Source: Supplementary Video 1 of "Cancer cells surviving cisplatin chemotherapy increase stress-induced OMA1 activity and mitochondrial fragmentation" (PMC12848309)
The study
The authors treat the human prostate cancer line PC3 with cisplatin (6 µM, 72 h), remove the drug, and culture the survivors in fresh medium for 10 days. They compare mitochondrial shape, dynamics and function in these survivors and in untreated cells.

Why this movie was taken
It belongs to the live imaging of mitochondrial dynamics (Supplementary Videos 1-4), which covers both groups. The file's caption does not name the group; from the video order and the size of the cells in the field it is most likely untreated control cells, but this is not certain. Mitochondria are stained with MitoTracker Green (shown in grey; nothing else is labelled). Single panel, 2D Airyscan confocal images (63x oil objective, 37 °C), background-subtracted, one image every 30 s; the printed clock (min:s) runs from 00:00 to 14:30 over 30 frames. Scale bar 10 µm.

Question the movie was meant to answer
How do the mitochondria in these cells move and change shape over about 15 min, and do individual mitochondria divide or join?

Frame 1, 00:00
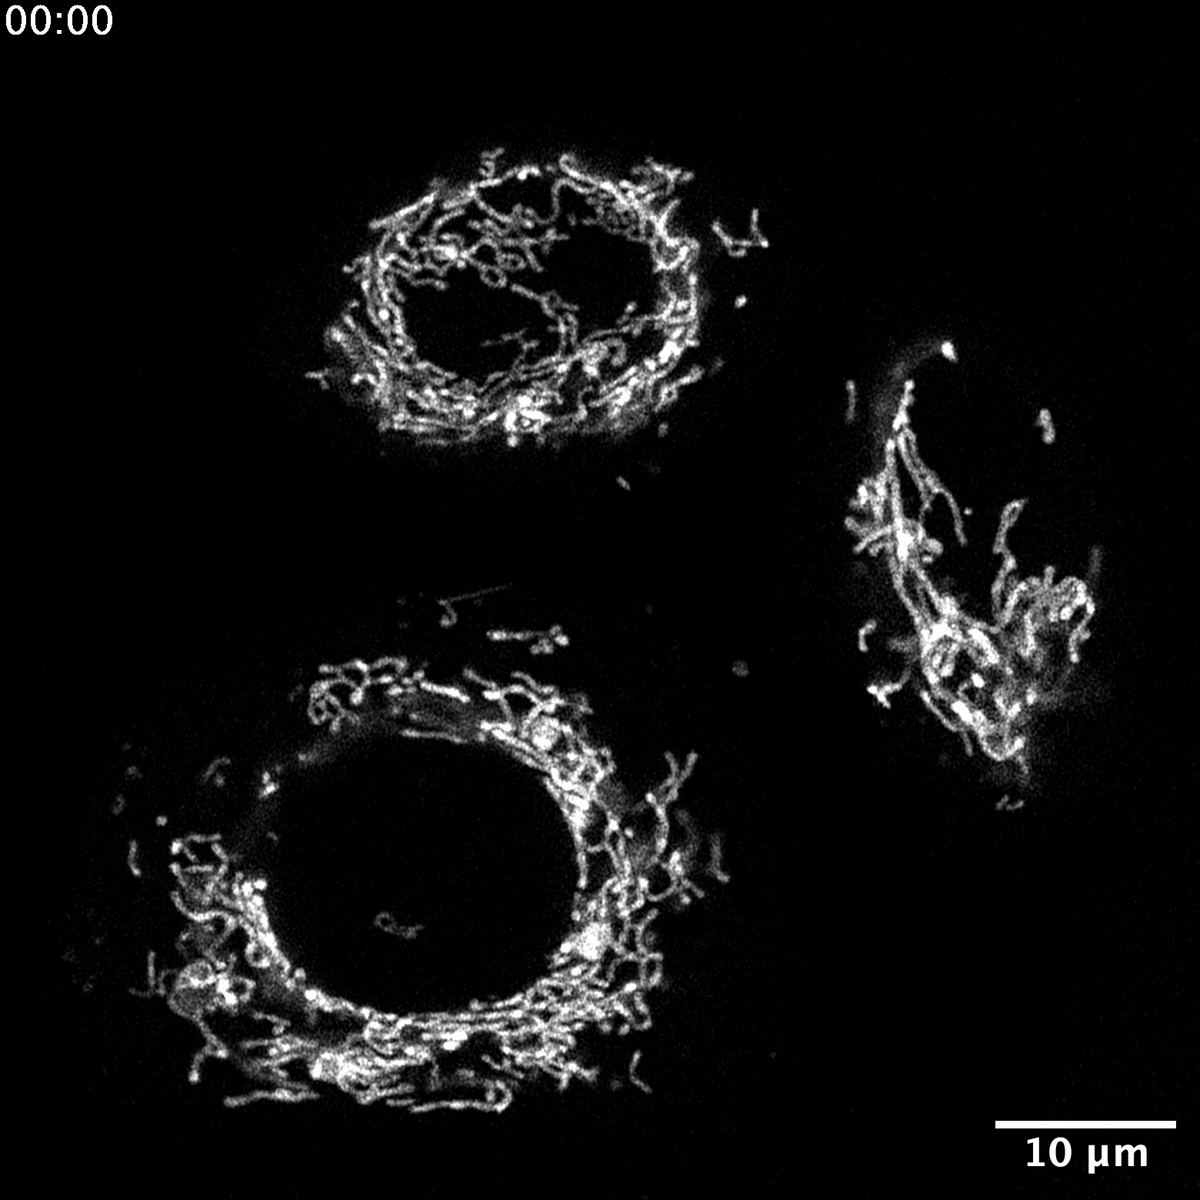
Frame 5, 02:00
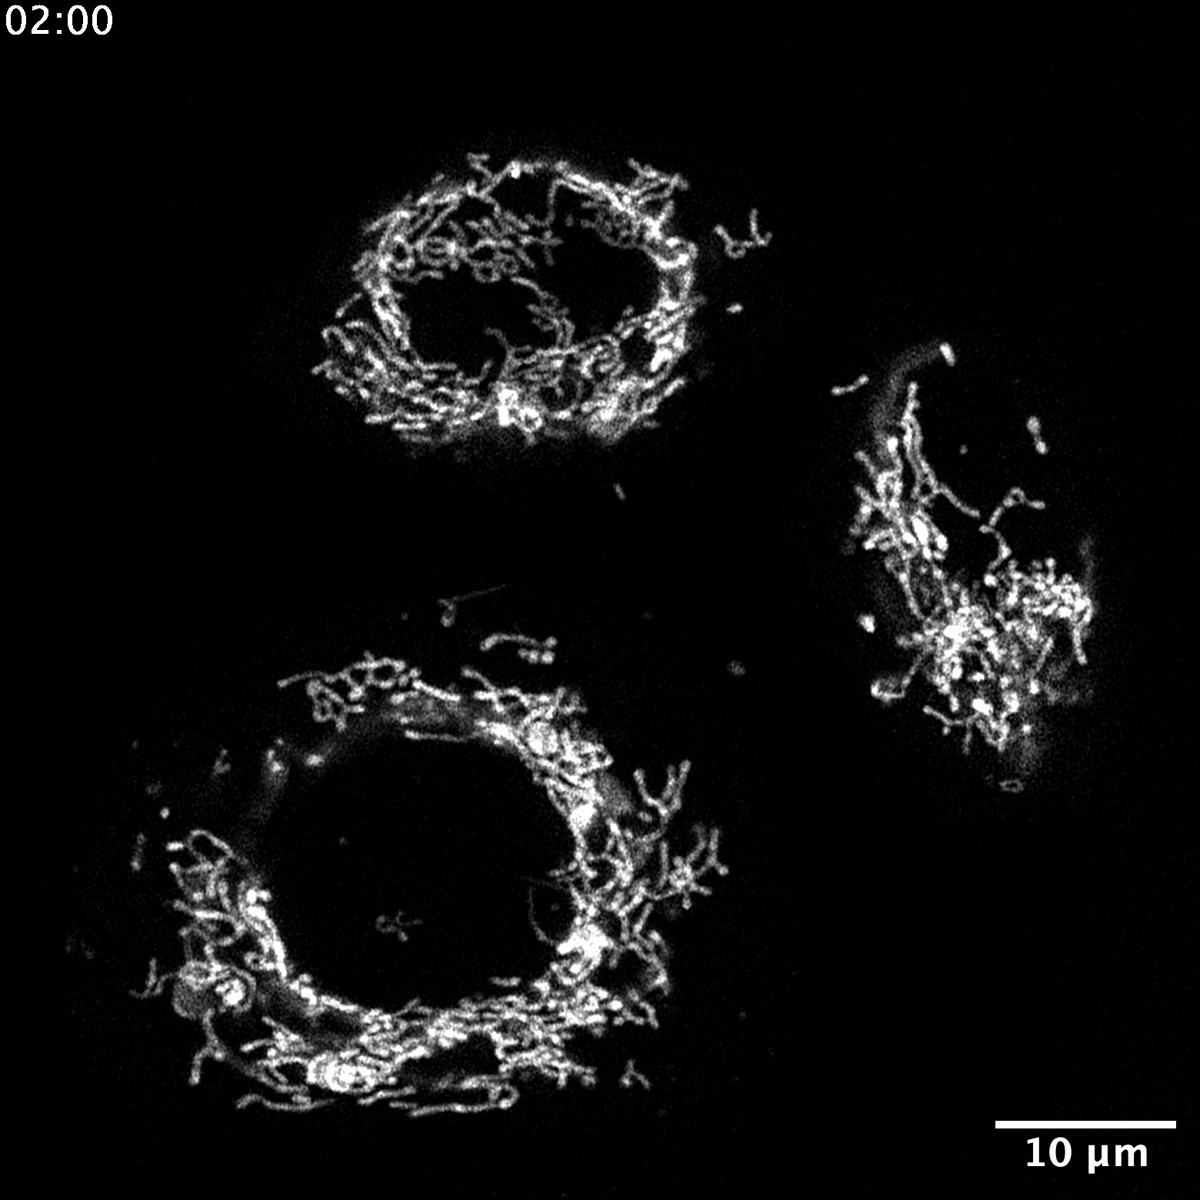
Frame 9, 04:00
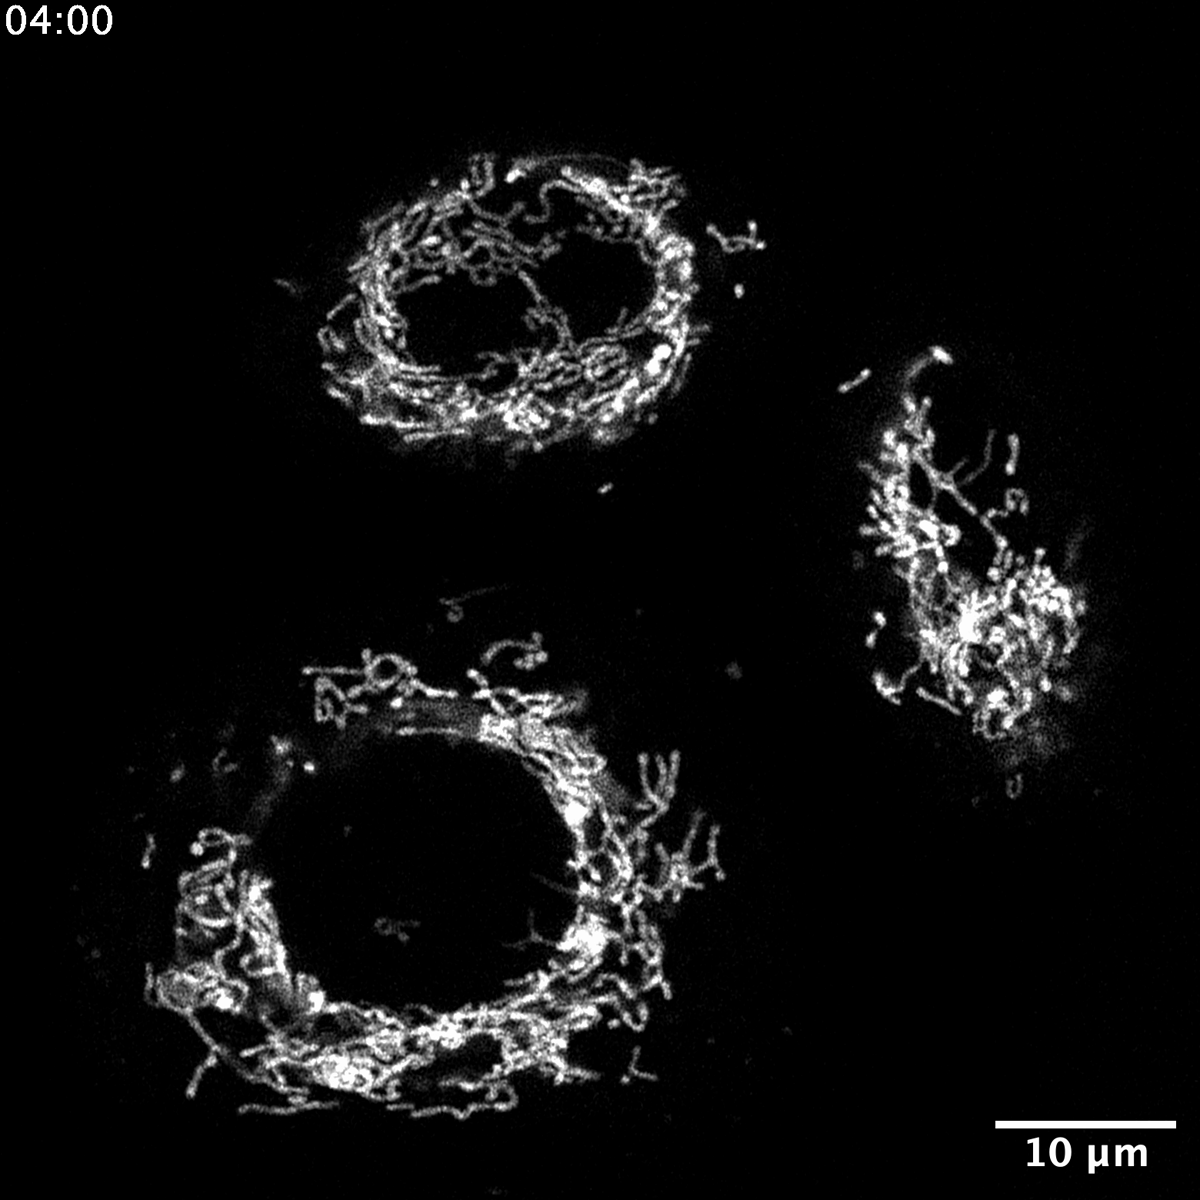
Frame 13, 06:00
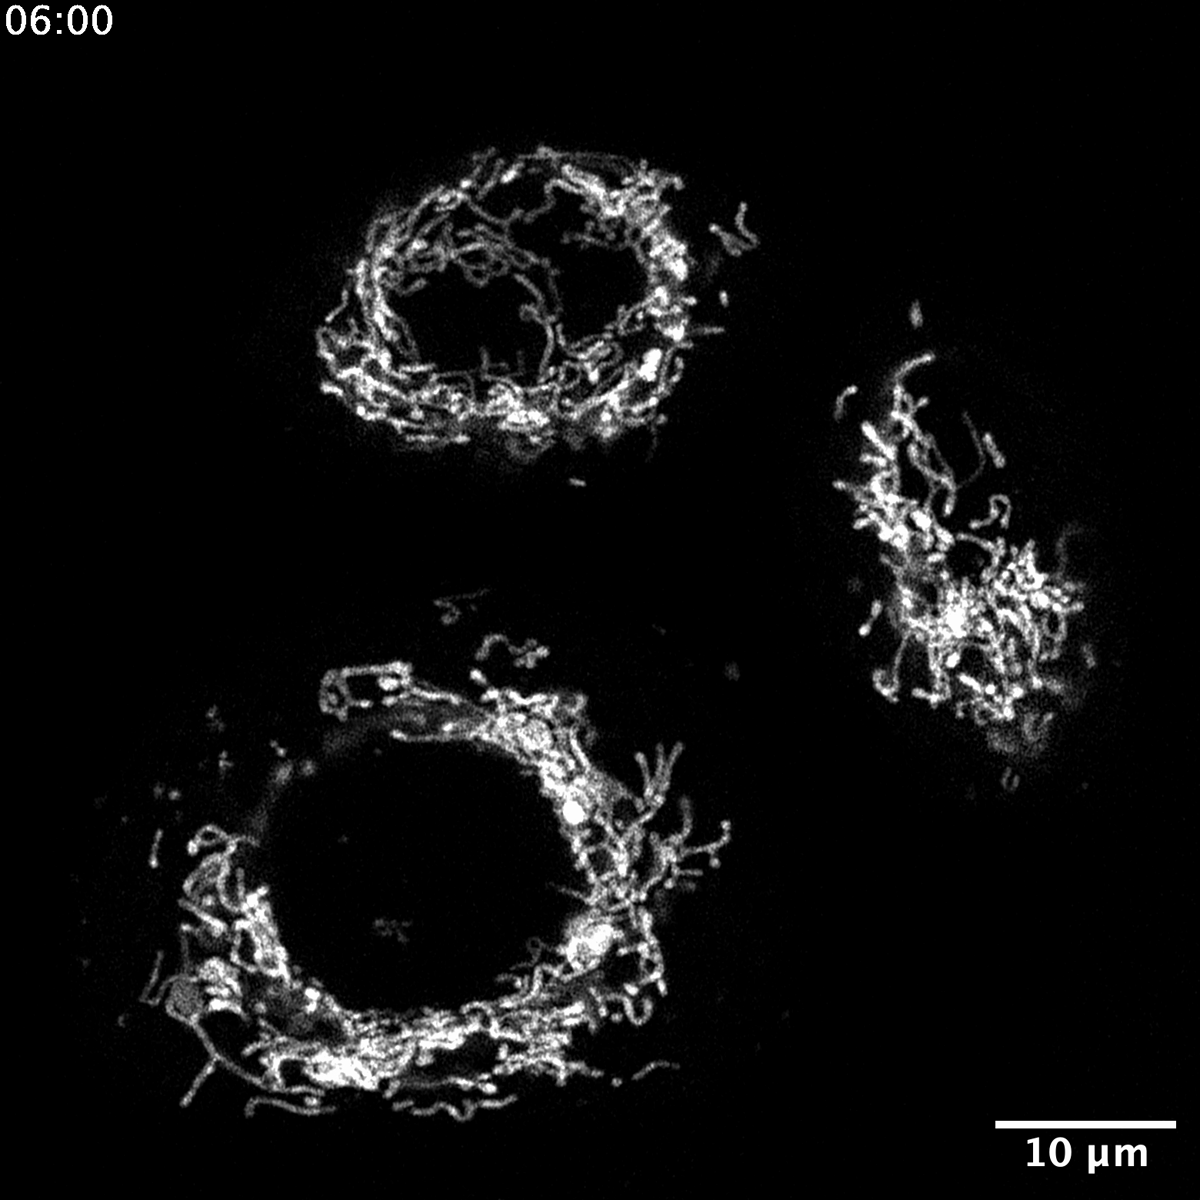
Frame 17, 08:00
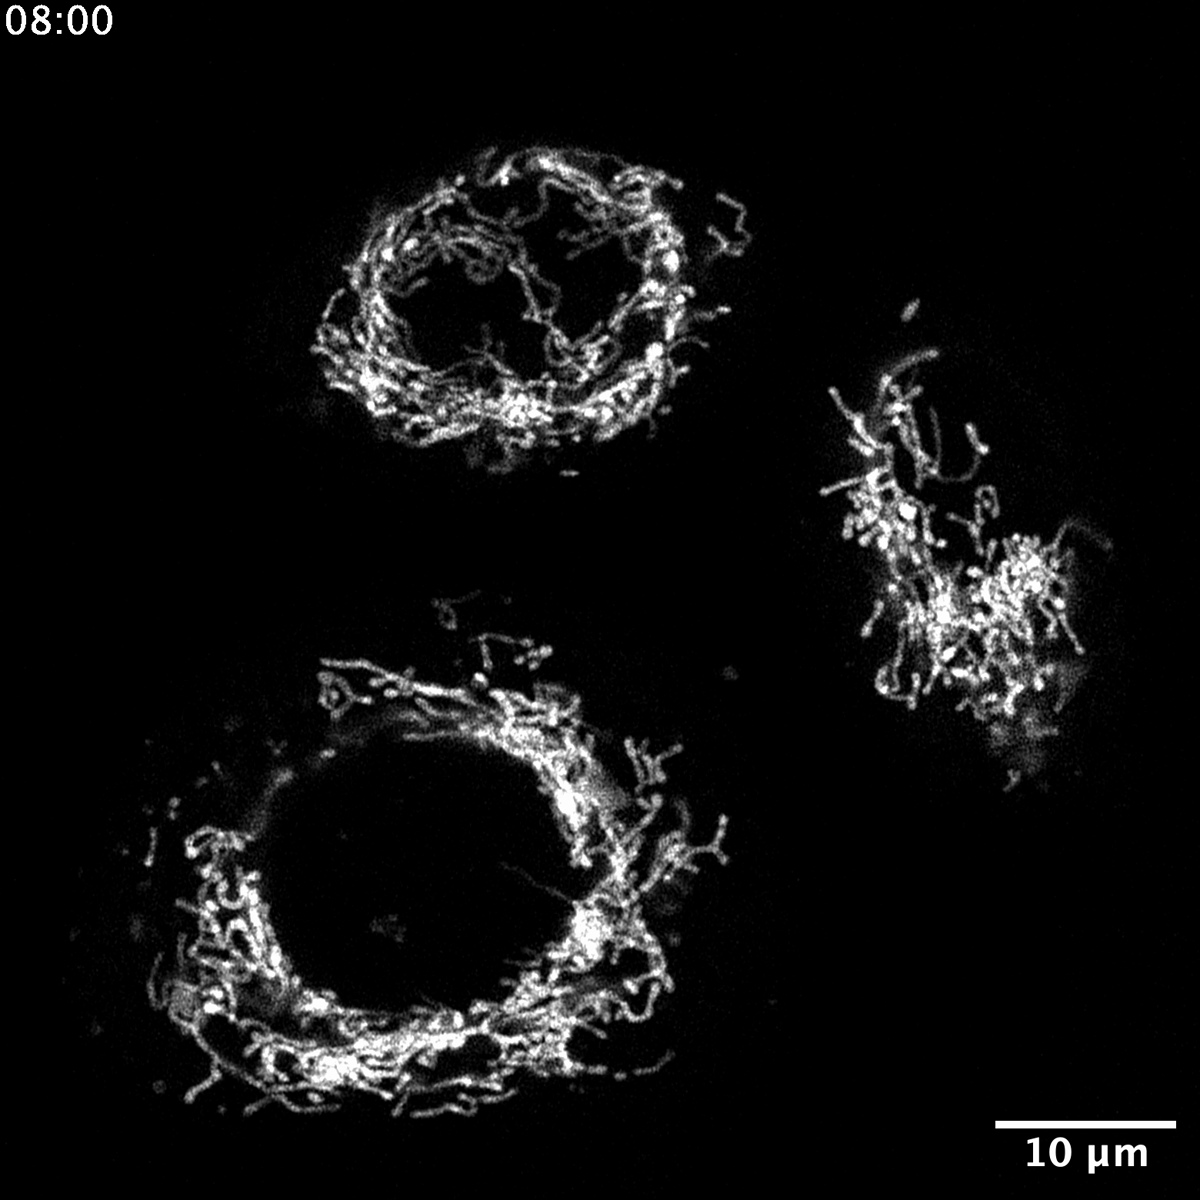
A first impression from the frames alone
One cell beads its mitochondria as imaging starts, then partly recovers under continued imaging. Seen: long parallel tubules at 00:00 turn into beads and knots from 00:30 to 02:00, and by about 10:00-12:00 many stretches are smooth tubules again. The upper and lowest cells get the same exposure without an equally strong, simultaneous response. Known: light stress, calcium rises, membrane tension and passing actin waves can reshape mitochondria in other cells. Inference: the onset with the first exposures fits photostress, but recovery under continued imaging fits a transient pulse (calcium or actin) better than cumulative damage. A focus change in a thick cell could contribute.

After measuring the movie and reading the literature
One cell's mitochondria abruptly bead and lose alignment
In one of three cancer cells filmed together (one event), smooth parallel mitochondria became beaded and tangled within about a minute of the recording's start, with only weak signs of later smoothing, while the two neighbours did not change; the cause is untested.

This is one event in one of three cells, and the tests that would fix its cause (z-stack, dark control, calcium or actin reporter) cannot be run on this film.

In the third cell, frame 1 shows smooth, rather thick tubules running in parallel along the waist, and a dense lobe. Thirty seconds later many are segmented, kinked and knotted, and by 60-90 s much of the parallel order is gone. An arched tubule at the top of the right lobe is the clearest example: a ribbon becomes a string of beads that still looks continuous.

The change is measurable. Intensity variation along tubules rises from 0.125 to 0.175 and then 0.185, and alignment falls from 0.397 to 0.302 and then 0.265. The first step (+40% and -24%) exceeds any step, at any time, in 11 comparison regions, where the largest are 10% and 12%. These include the two neighbours scanned in the same frames, so display scaling, splicing or a field-wide focus jump cannot explain it. Synthetic beads move the measure as expected.

A focal shift within this cell is the serious artefact. Frame 1 is softer, its ridges are wider, and one of three isolated objects narrows by 12%. Against it, blurring frame 2 does not reproduce frame 1 in blobness, width and sharpness together, and the other two objects keep their width. A local shift bringing other mitochondria into the plane remains possible.

The recovery is weak. Over the whole cell beading falls to 0.166, about 30% of the way back, the neighbours' normal level. Alignment does not return, and blobness in the waist and mass boxes does not fall. Because the cell began unusually smooth for this movie, its peak is only about 10% above its neighbours. Its network also shortens from 370 to 319 px, mostly after the onset.

The cause cannot be told. Recording start is not proven to be first exposure, and no other movie repeats the event (0 of 3). Photostress is not favoured: two neighbours are spared, and MitoTracker Green did not cause light-induced pearling in a published test in other cells. Pearling or inner-compartment constriction fits the speed best, but published events are unsynchronised between mitochondria. Retraction and actin waves remain.

The source paper uses these films for fission and fusion rates and, in the passages and figures opened, does not mention the episode. The nearest opened paper, PMC5472732, already shows reversible beading. What is left is its spread across one PC3 cell, seen once.

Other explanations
(1) Focus, tilt or z-shift in a thick cell: about 20% as main cause, and not testable without z-stacks. For: sharpness rises 0.642 to 0.731 in frames 1-4, ridges are wider in frame 1, one of three isolated objects narrows 12%. Against: blurring frame 2 never reproduces frame 1 (1.5 px: bead CV 0.145, width 4.87, sharpness 0.54, blobness 0.154 against 0.130, alignment 0.365); two of three isolated objects keep their width within 2%; neighbours' sharpness is unchanged (0.830 to 0.833; 0.778 to 0.778).
(2) Retraction or loss of tension that buckles and crowds tubules: about 20%. For: span falls 14%, alignment is lost for good. Against: most shortening follows the step (370 to 363 px by frame 5); curvature hardly changes (0.050 to 0.051-0.060).
(3) Photostress from 488 nm: about 15%; untested. For: onset at the recording's start. Against: 2 of 2 neighbours and 9 of 9 other regions show no such step under the same protocol; MitoTracker Green did not give the light-induced pearl-necklace in PMC11853634, though in other cells. The partial whole-cell recovery is too weak to count much against it.
(4) Passing actin wave: about 10%; untested. For: 14.0 min cycle with fragmentation then re-fusion (PMC5056443). Against: waves take about 22% of mitochondria at a time, stepping every 3.7 min; here waist and mass change together in 30-60 s.
(5) Splice, saturation, display scaling: under 2% (neighbours unchanged).

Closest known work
Nearest: PMC5472732 (opened in passages): spontaneous, repetitive, reversible beads-on-a-string inner-compartment constriction in neurons, also 293T, HeLa, HepG2; Ca2+ entry drives it. Same: fast beading seen with a matrix label. Differs: single unsynchronised mitochondria there, most of one cell here, with no calcium signal. Left as new: only the near-synchronous spread across one PC3 cell, n = 1.
PMC13627768 (opened in passages): review of mitochondrial pearling; sets criteria (contour continuity, kinetics) that this movie only partly meets.
PMC11853634 (opened in passages): light-induced pearl-necklace within seconds, reversed when light stops; fibroblasts with reduced fission, red dyes; not with MitoTracker Green, not in HeLa.
PMC5056443 (opened in passages): actin cycling in HeLa and COS-7, 14 min per cycle, local fragmentation and re-fusion; different spatial pattern.
PMC7044169 (not opened; abstract): wounding gives rapid, reversible, MIRO-1/Ca2+-dependent fragmentation.

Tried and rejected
A skeleton CV over the whole mask shows no clear step (0.429 to 0.443, range 0.37-0.45) because crowding and haze dominate; I then used a per-segment CV, checked on synthetic beads. This measure was chosen after the first one failed, so the independent alignment and blobness steps matter. Optical-flow strain is unreliable (jumps of 9-20 px; -17.5% for the upper cell, whose span did not shrink) and is not used. Segment number, segment length and curvature show no step, so wholesale fragmentation at the onset is not supported. Density of maxima was too noisy (z about 2). Haze follows a background fall everywhere and says nothing about cell shape.

